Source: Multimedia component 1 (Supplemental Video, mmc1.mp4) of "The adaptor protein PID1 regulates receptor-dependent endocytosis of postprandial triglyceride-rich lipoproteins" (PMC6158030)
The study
The authors ask what the adaptor protein PID1, previously reported as an intracellular binding partner of the lipoprotein receptor LRP1, does in hepatocytes. They use cultured cells and mice lacking PID1.

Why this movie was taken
Intravital confocal microscopy of the exposed liver in living, anaesthetised mice. All mice lack the LDL receptor. Left column: controls with hepatic PID1 (LDLR-/- PID1fl/fl alb-Cre-). Right column: liver-specific PID1 knockout (alb-Cre+). Top row ("Mock"): saline. Bottom row: insulin, 1 U/kg. Fasted mice received saline or insulin intraperitoneally; after 10 min they were anaesthetised and the liver was prepared for imaging. A Cy5-labelled antibody against the extracellular part of LRP1 was then injected into the tail vein. Green shows this antibody, used to report LRP1 at the cell surface. Binding was monitored for 10 min; acquisition was at 30 fps. A printed clock, probably min:s, reads 03:36 in the last usable frame. The movie opens on a blank frame. No scale bar is visible.

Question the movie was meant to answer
How does the antibody signal develop over time in each panel, and does it differ with insulin treatment or hepatic PID1 genotype?

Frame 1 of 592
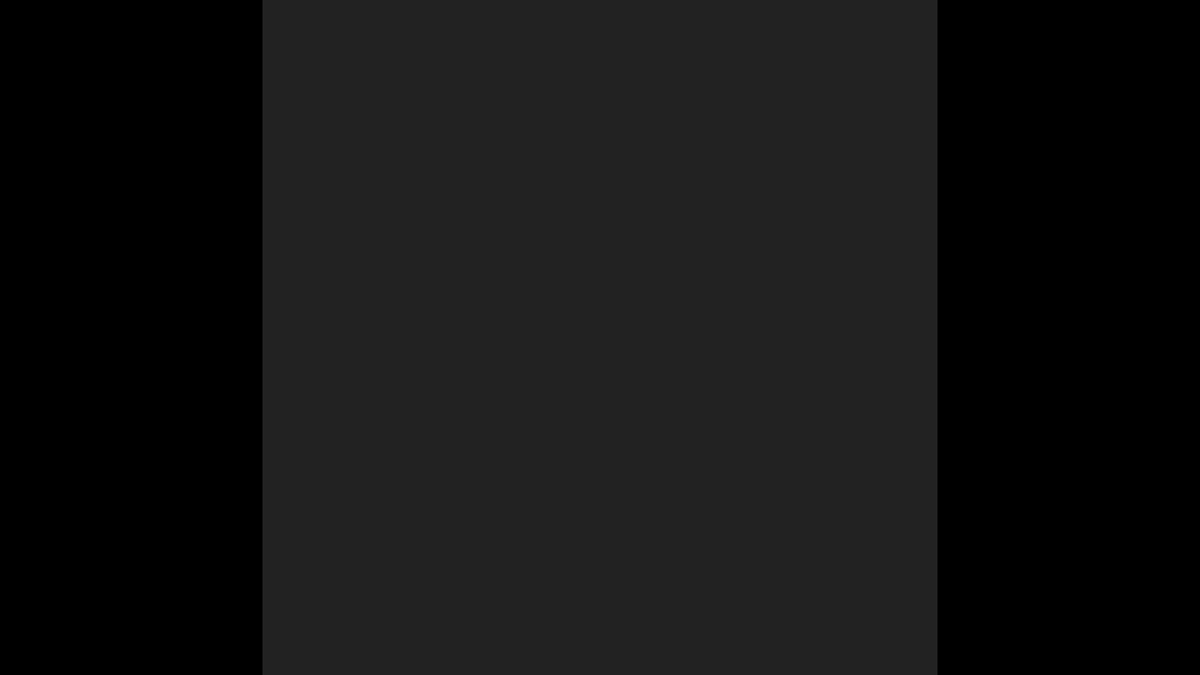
The living liver takes up lipoprotein remnants from blood that percolates through sinusoids between plates of hepatocytes. Sinusoidal endothelium is fenestrated, so plasma proteins, including an injected antibody, can pass through to the space of Disse and reach the hepatocyte's microvillous basolateral membrane. There LRP1 binds remnants, is endocytosed and recycles. These mice lack the LDL receptor, which leaves LRP1 a larger share of remnant clearance. In other work, insulin moves LRP1 from intracellular stores to the hepatocyte surface. PID1 binds LRP1 inside the cell, so it could hold the receptor in those stores or influence its sorting; which of these it does, and whether insulin acts through it, is what the knockout tests.

The Cy5 antibody sees only LRP1 exposed to blood or interstitial fluid, though unbound antibody in the lumen, uptake by Kupffer or endothelial cells, and antibody endocytosed with its receptor could also contribute signal. If PID1 retains LRP1, saline-treated knockouts should bind more antibody than saline controls, and insulin should add less.

The livers' state cannot be read yet: the opening frame is uniformly blank even when brightened, with no sinusoids, cells or panels, so it is no evidence of absent LRP1 or a pre-binding baseline.

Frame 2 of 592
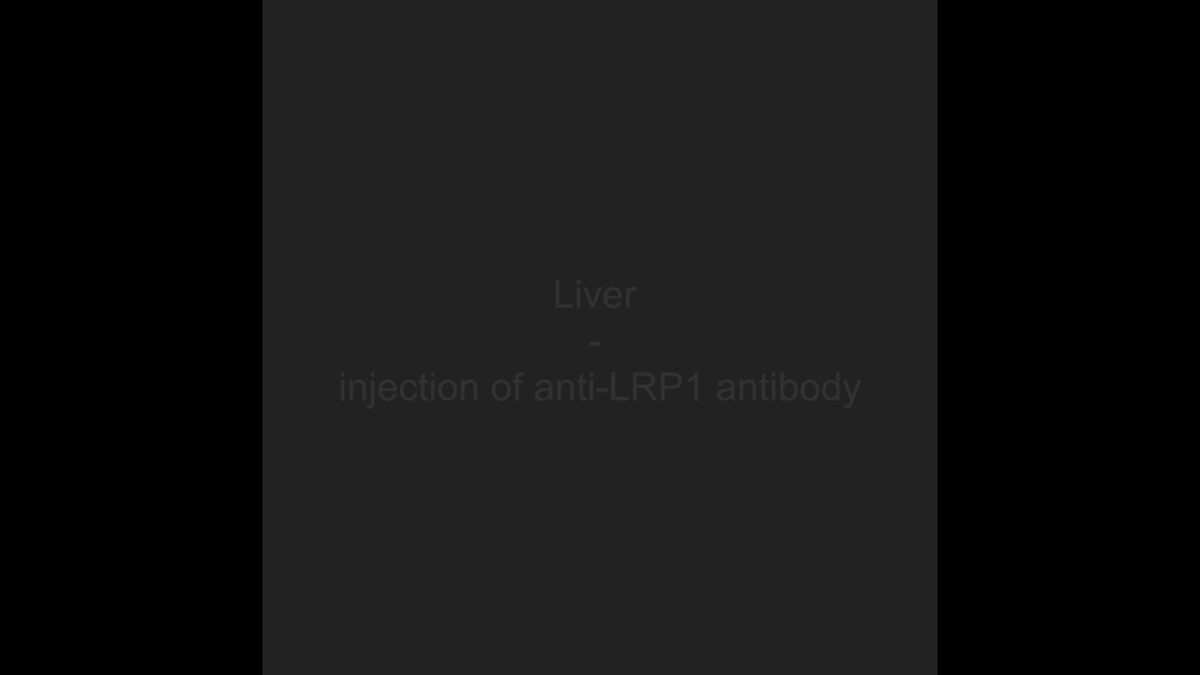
The liver is still not in view, so nothing can be said about LRP1 at the hepatocyte surface: only a title is fading in, naming the organ and the injection of anti-LRP1 antibody. The blank opening was therefore the lead-in to this title and not dark tissue, so no antibody-free baseline has been shown for any of the four mice.

The title does not mark when the antibody reached the liver. From the tail vein, it must pass through the heart and lungs before entering the sinusoids by way of the portal vein and hepatic artery, which in mice normally takes seconds. The earliest signal will therefore probably reflect blood delivery as much as receptor binding. Signal that keeps building along the sinusoid borders would fit binding better, though it would not by itself separate hepatocyte LRP1 from uptake by sinusoidal cells.

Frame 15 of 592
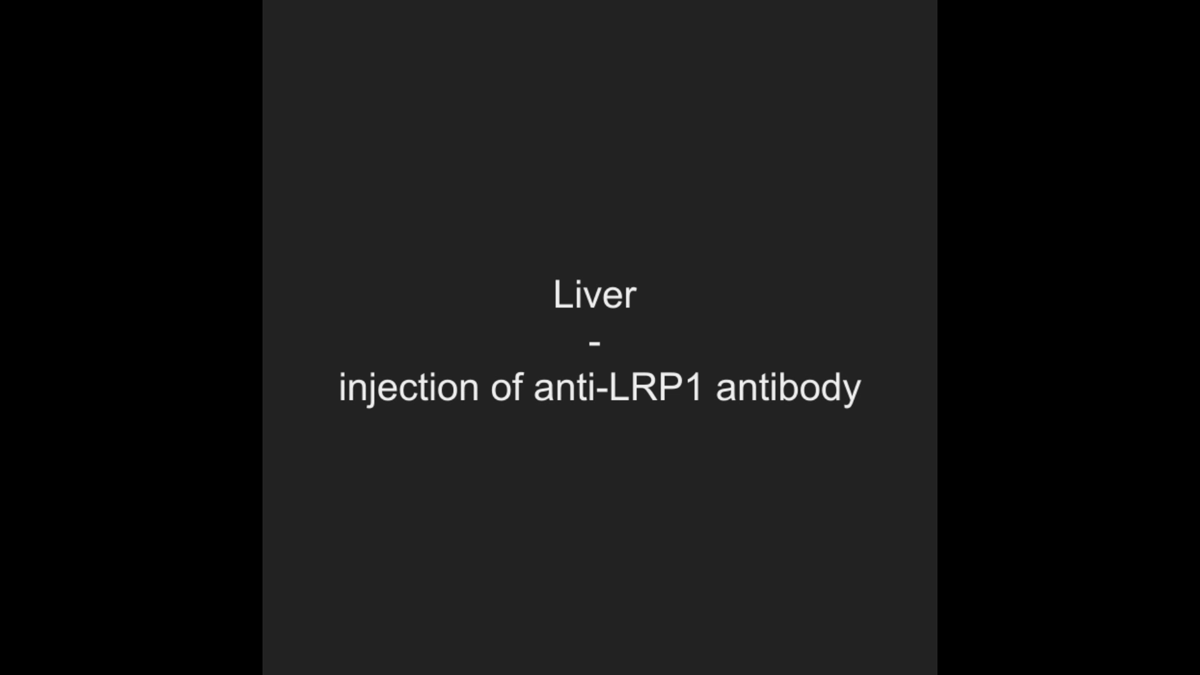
The hepatocytes have still not been shown: the title has only reached full brightness, so this interval carries no information about LRP1 or antibody binding in any of the four livers.

The protocol does limit what later frames can show. Insulin or saline was given more than 10 min before the antibody, so any insulin-driven movement of LRP1 to the hepatocyte surface has probably already begun, and may be largely complete, before imaging starts. A rising signal will therefore mostly follow antibody delivery and binding, not receptors arriving in real time. Because LRP1 recycles constitutively, within minutes in cultured cells, antibody could also label receptors that reach the surface during imaging and be carried inside with them, so a late signal may reflect the cycling pool as well as the surface pool.

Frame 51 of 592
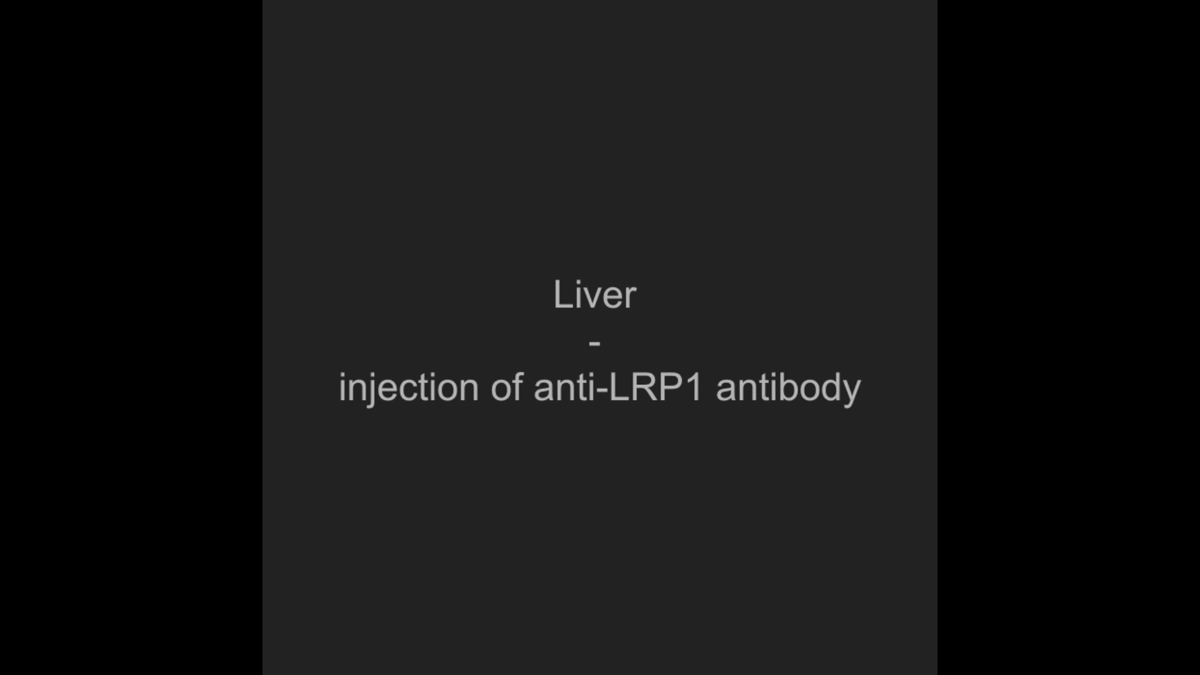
None of the four livers has come into view yet. The title is now fading out, so this interval says nothing about LRP1 exposure or antibody binding, and the dimming is not loss of Cy5 signal.

The knockout design will help in reading the tissue once it appears. Alb-Cre deletes mainly in hepatocytes, so Kupffer and sinusoidal endothelial cells should keep any PID1 they express in both genotypes. Antibody taken up by those cells should therefore be broadly similar between columns, and a reproducible genotype difference along the hepatocyte borders would point to PID1 acting in hepatocytes. Insulin is less selective, because it can also alter liver blood flow and so antibody delivery. For that reason the early luminal signal in each liver will matter when later differences between the saline and insulin rows are judged.

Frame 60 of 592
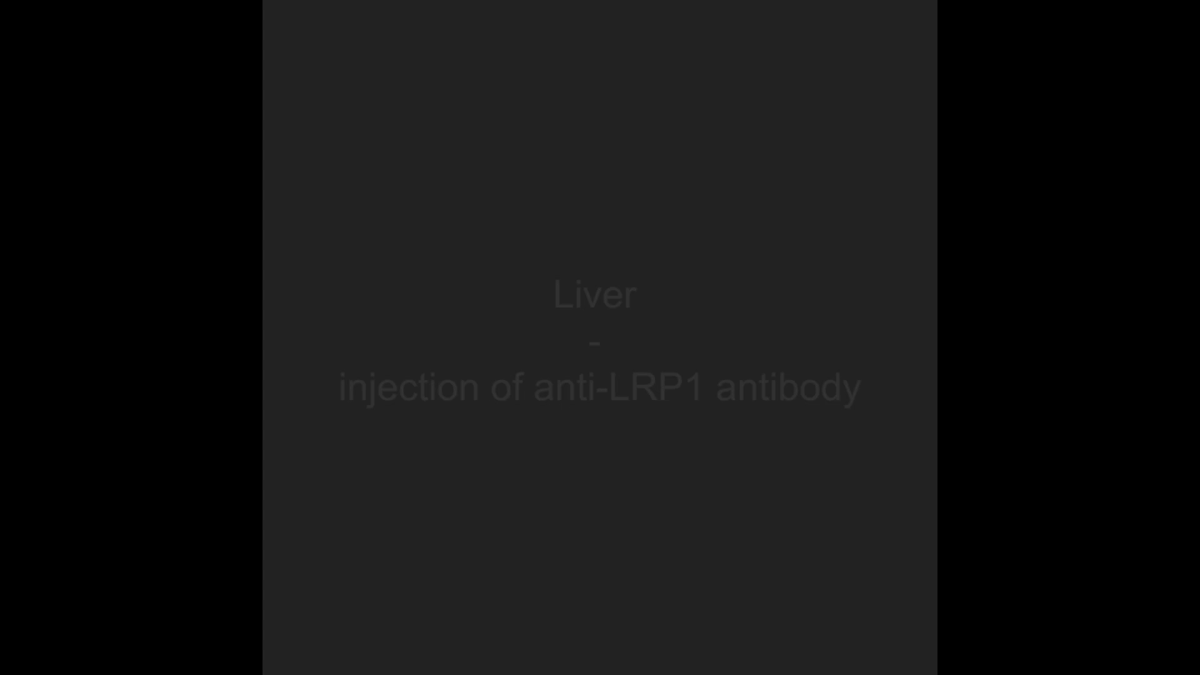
The livers are still out of view. The title has faded almost to nothing with no tissue appearing behind it, so this interval gives no evidence about LRP1 at the hepatocyte surface, and the question of insulin and PID1 remains open.

The first tissue frames will show whether each liver begins without antibody. Hepatocytes autofluoresce mainly at shorter wavelengths, from NAD(P)H, flavins and vitamin A in neighbouring stellate cells, and only weakly in the far red where Cy5 emits. An unlabelled liver should therefore look nearly dark, and if sinusoids are already outlined at the start, antibody has probably arrived and the earliest binding has been missed. That matters because a difference in starting signal between mice could reflect injection timing and not the amount of LRP1 exposed.

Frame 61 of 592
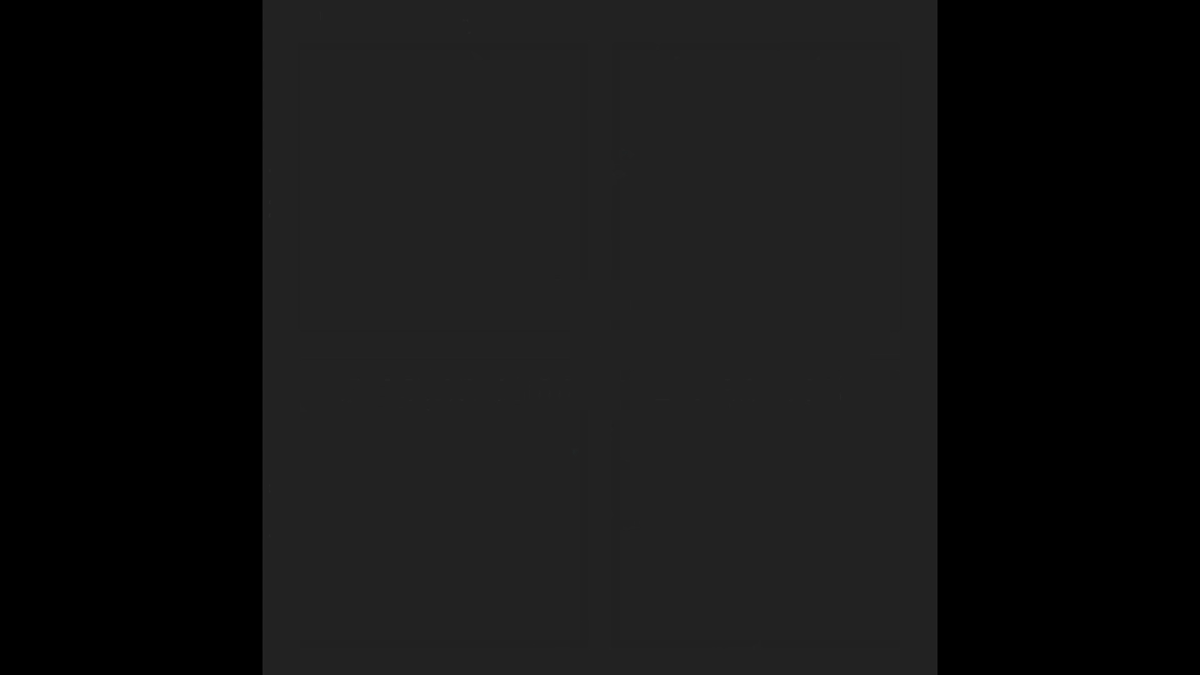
The four livers are only beginning to fade in, as barely visible panel outlines with no sinusoids or hepatocyte borders inside them, so LRP1 exposure still cannot be judged in any of them. A single trace of signal in the insulin-treated control is too faint and isolated to count as bound antibody. If it persists once the fade is complete, its position will help. An isolated spot could be a Kupffer cell, which can capture antibody through Fc receptors or may simply be autofluorescent, whereas LRP1 on hepatocytes should follow the sinusoidal faces of many neighbouring cells.

Any brightening over the next frames will come at least partly from the edited fade and must not be read as antibody binding or as LRP1 moving to the surface. The first fully faded-in frame is the earliest usable starting point for comparing the four mice.

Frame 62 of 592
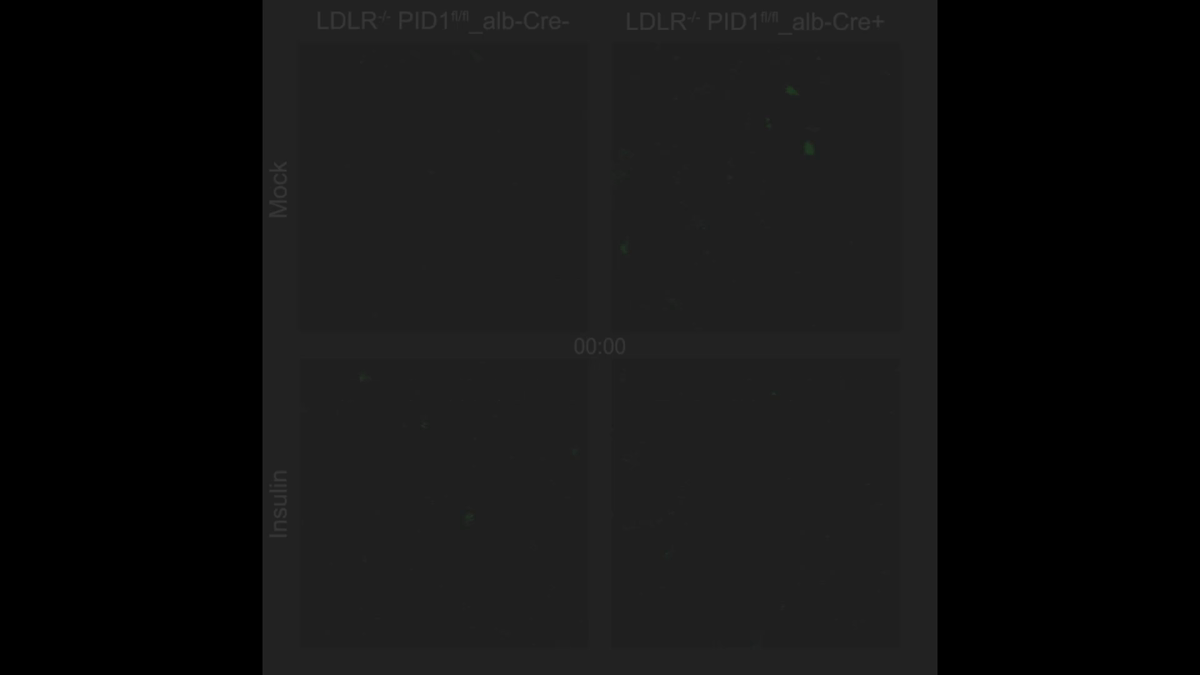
The four livers enter the record at clock 00:00 with no resolvable antibody pattern: neither sinusoids nor hepatocyte borders are outlined, even when brightened. This fits a start before much antibody has reached the tissue, though the fade-in is unfinished and could hide weak sinusoidal signal.

What does show is a few compact, scattered spots, strongest in the saline-treated knockout, fewer and weaker in both insulin-treated livers, and almost absent in the saline control. The earlier trace in the insulin-treated control persists and now has similar neighbours. LRP1 exposed on hepatocytes should mark many adjoining cells along their blood-facing sides, so these spots are more likely autofluorescent material, such as lipofuscin, or Kupffer cells that are autofluorescent or have already captured antibody. Their uneven number probably reflects the field chosen in each mouse, and should not be taken as LRP1 released to the surface by PID1 loss.

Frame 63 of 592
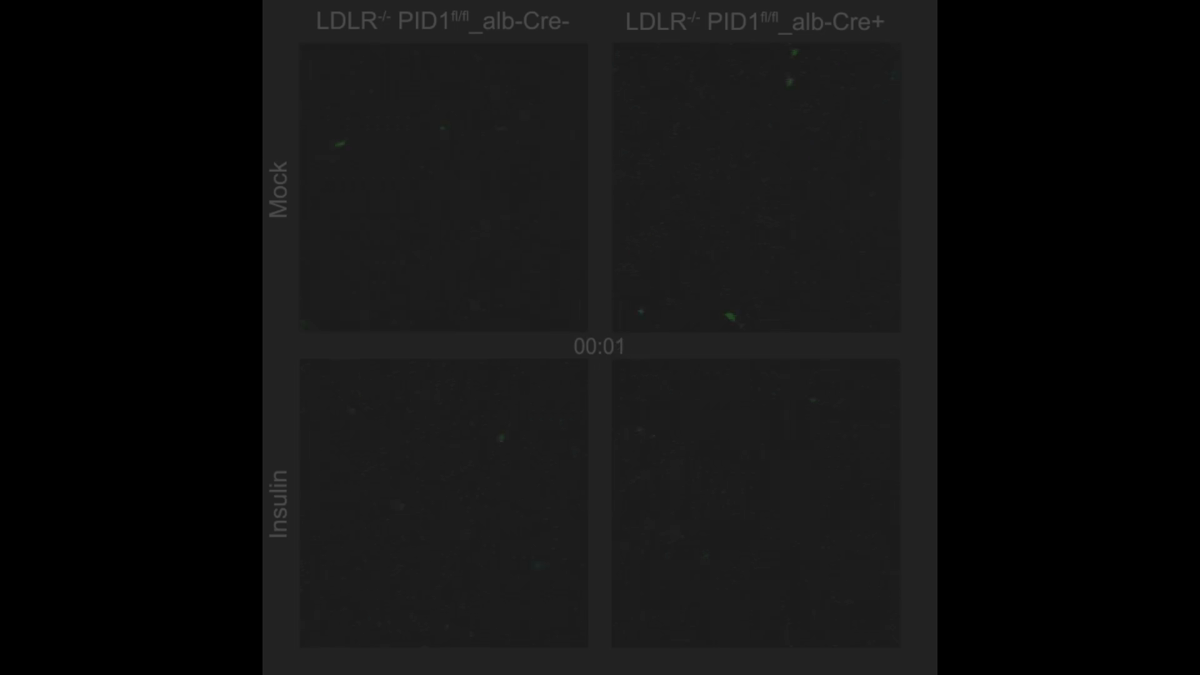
Bright bodies in the living liver have changed places within a second, while the hepatocytes still show no antibody pattern. By clock 00:01 the saline knockout has lost its earlier group and gained another, with no common shift among the bodies in view.

Two processes could do this. Sinusoidal blood normally moves fast enough to replace free objects between frames, so circulating cells or antibody aggregates are possible. Equally, a breath could slide or tilt the liver far enough to carry one group of fixed bodies, such as lipofuscin or Kupffer cells, out of view and bring in their neighbours. One step cannot separate these. The test is whether the same arrangement comes back with its spacing kept, which tissue would do and flowing blood would not.

Spots now also appear in the saline control, which had almost none, so their number varies from moment to moment and is no measure of PID1 loss or insulin action. Binding to hepatocytes would instead persist along their sinusoidal borders.

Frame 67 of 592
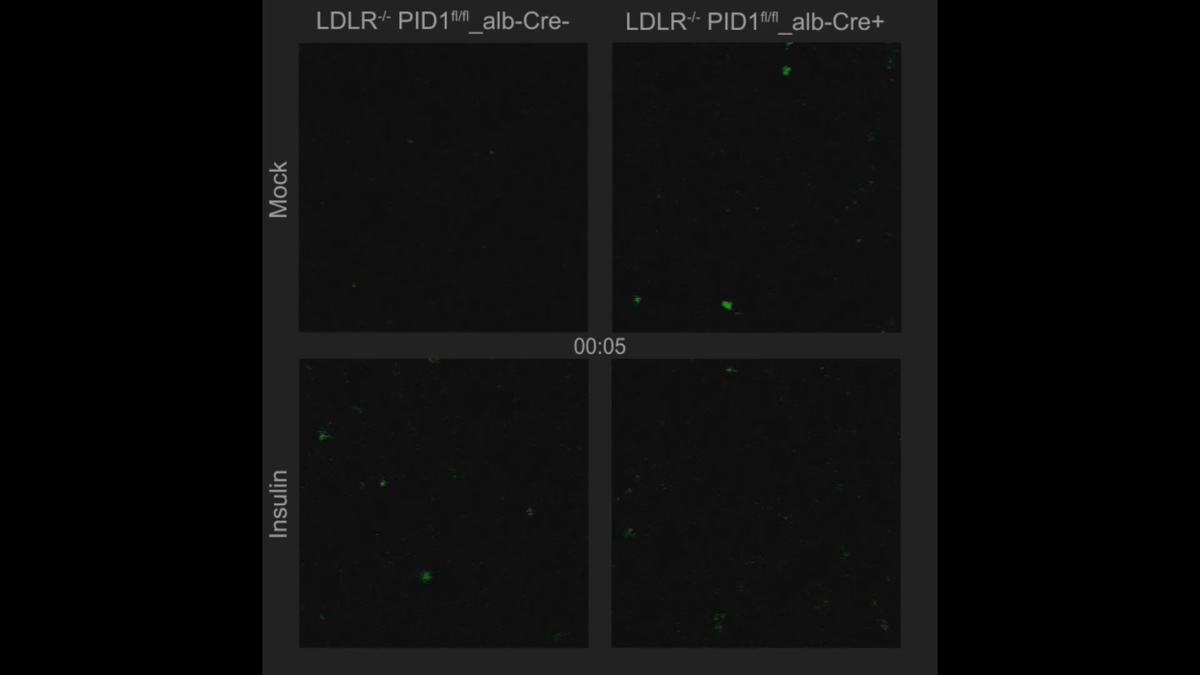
Resident cells or deposits in the living liver are probably being carried in and out of view by breathing. In the saline knockout, one spot constellation disappears at clock 00:02, when another replaces it, then returns by 00:03 and persists to 00:05 with its spacing nearly unchanged and a small common shift. In the saline control, a pair present at 00:01 reappears at 00:04 and is gone a second later. In the insulin-treated control, a trio seen at 00:02 is back at 00:05 with the same spacing after two seconds of a different view. Flowing blood would not restore these arrangements, so most of the objects are probably fixed, perhaps Kupffer cells or lipofuscin.

Hepatocyte LRP1 is still not visibly labelled in any mouse: no sinusoidal borders emerge by 00:05, and the spots' brightening is largely the edited fade. Spot differences between mice therefore reflect sampling and motion, and say nothing about insulin or PID1.

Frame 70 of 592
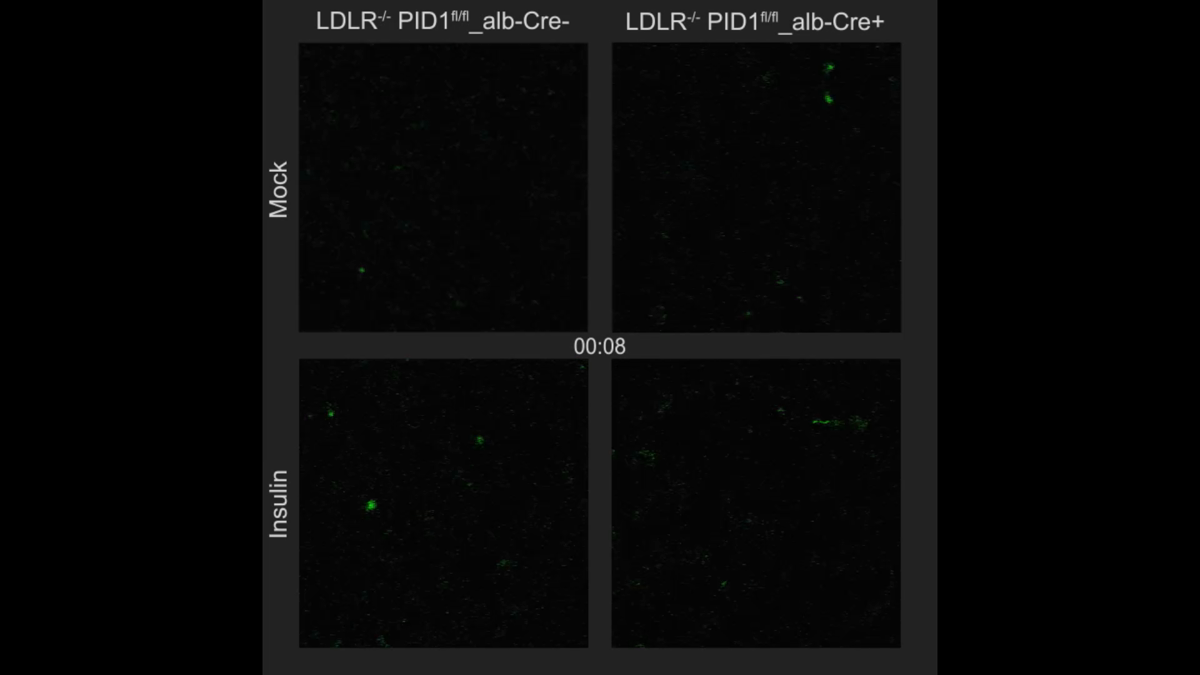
The living livers are still moving as tissue, with no sinusoidal borders marked by antibody in any mouse. In the insulin-treated control, the trio seen at clock 00:05 reappears at 00:08 with almost identical spacing, displaced together, as resident cells or deposits such as Kupffer cells or lipofuscin would be. In the saline knockout, the close pair slides about a third of the field at 00:06, bringing a brighter neighbour into view, then moves back by 00:07. So much of what looks like one arrangement replacing another is the liver sliding sideways, as breathing would cause, though a change of depth may add to it.

In the insulin-treated knockout, a small object drifts progressively and looks like a horizontal streak by 00:07. Movement during scanning could smear it, so it need not be a labelled sinusoid.

The fade-in is now nearly complete, making 00:08 close to a usable, low-signal starting point. Either little antibody has arrived or binding is below detection, so no insulin or PID1 effect can be inferred.

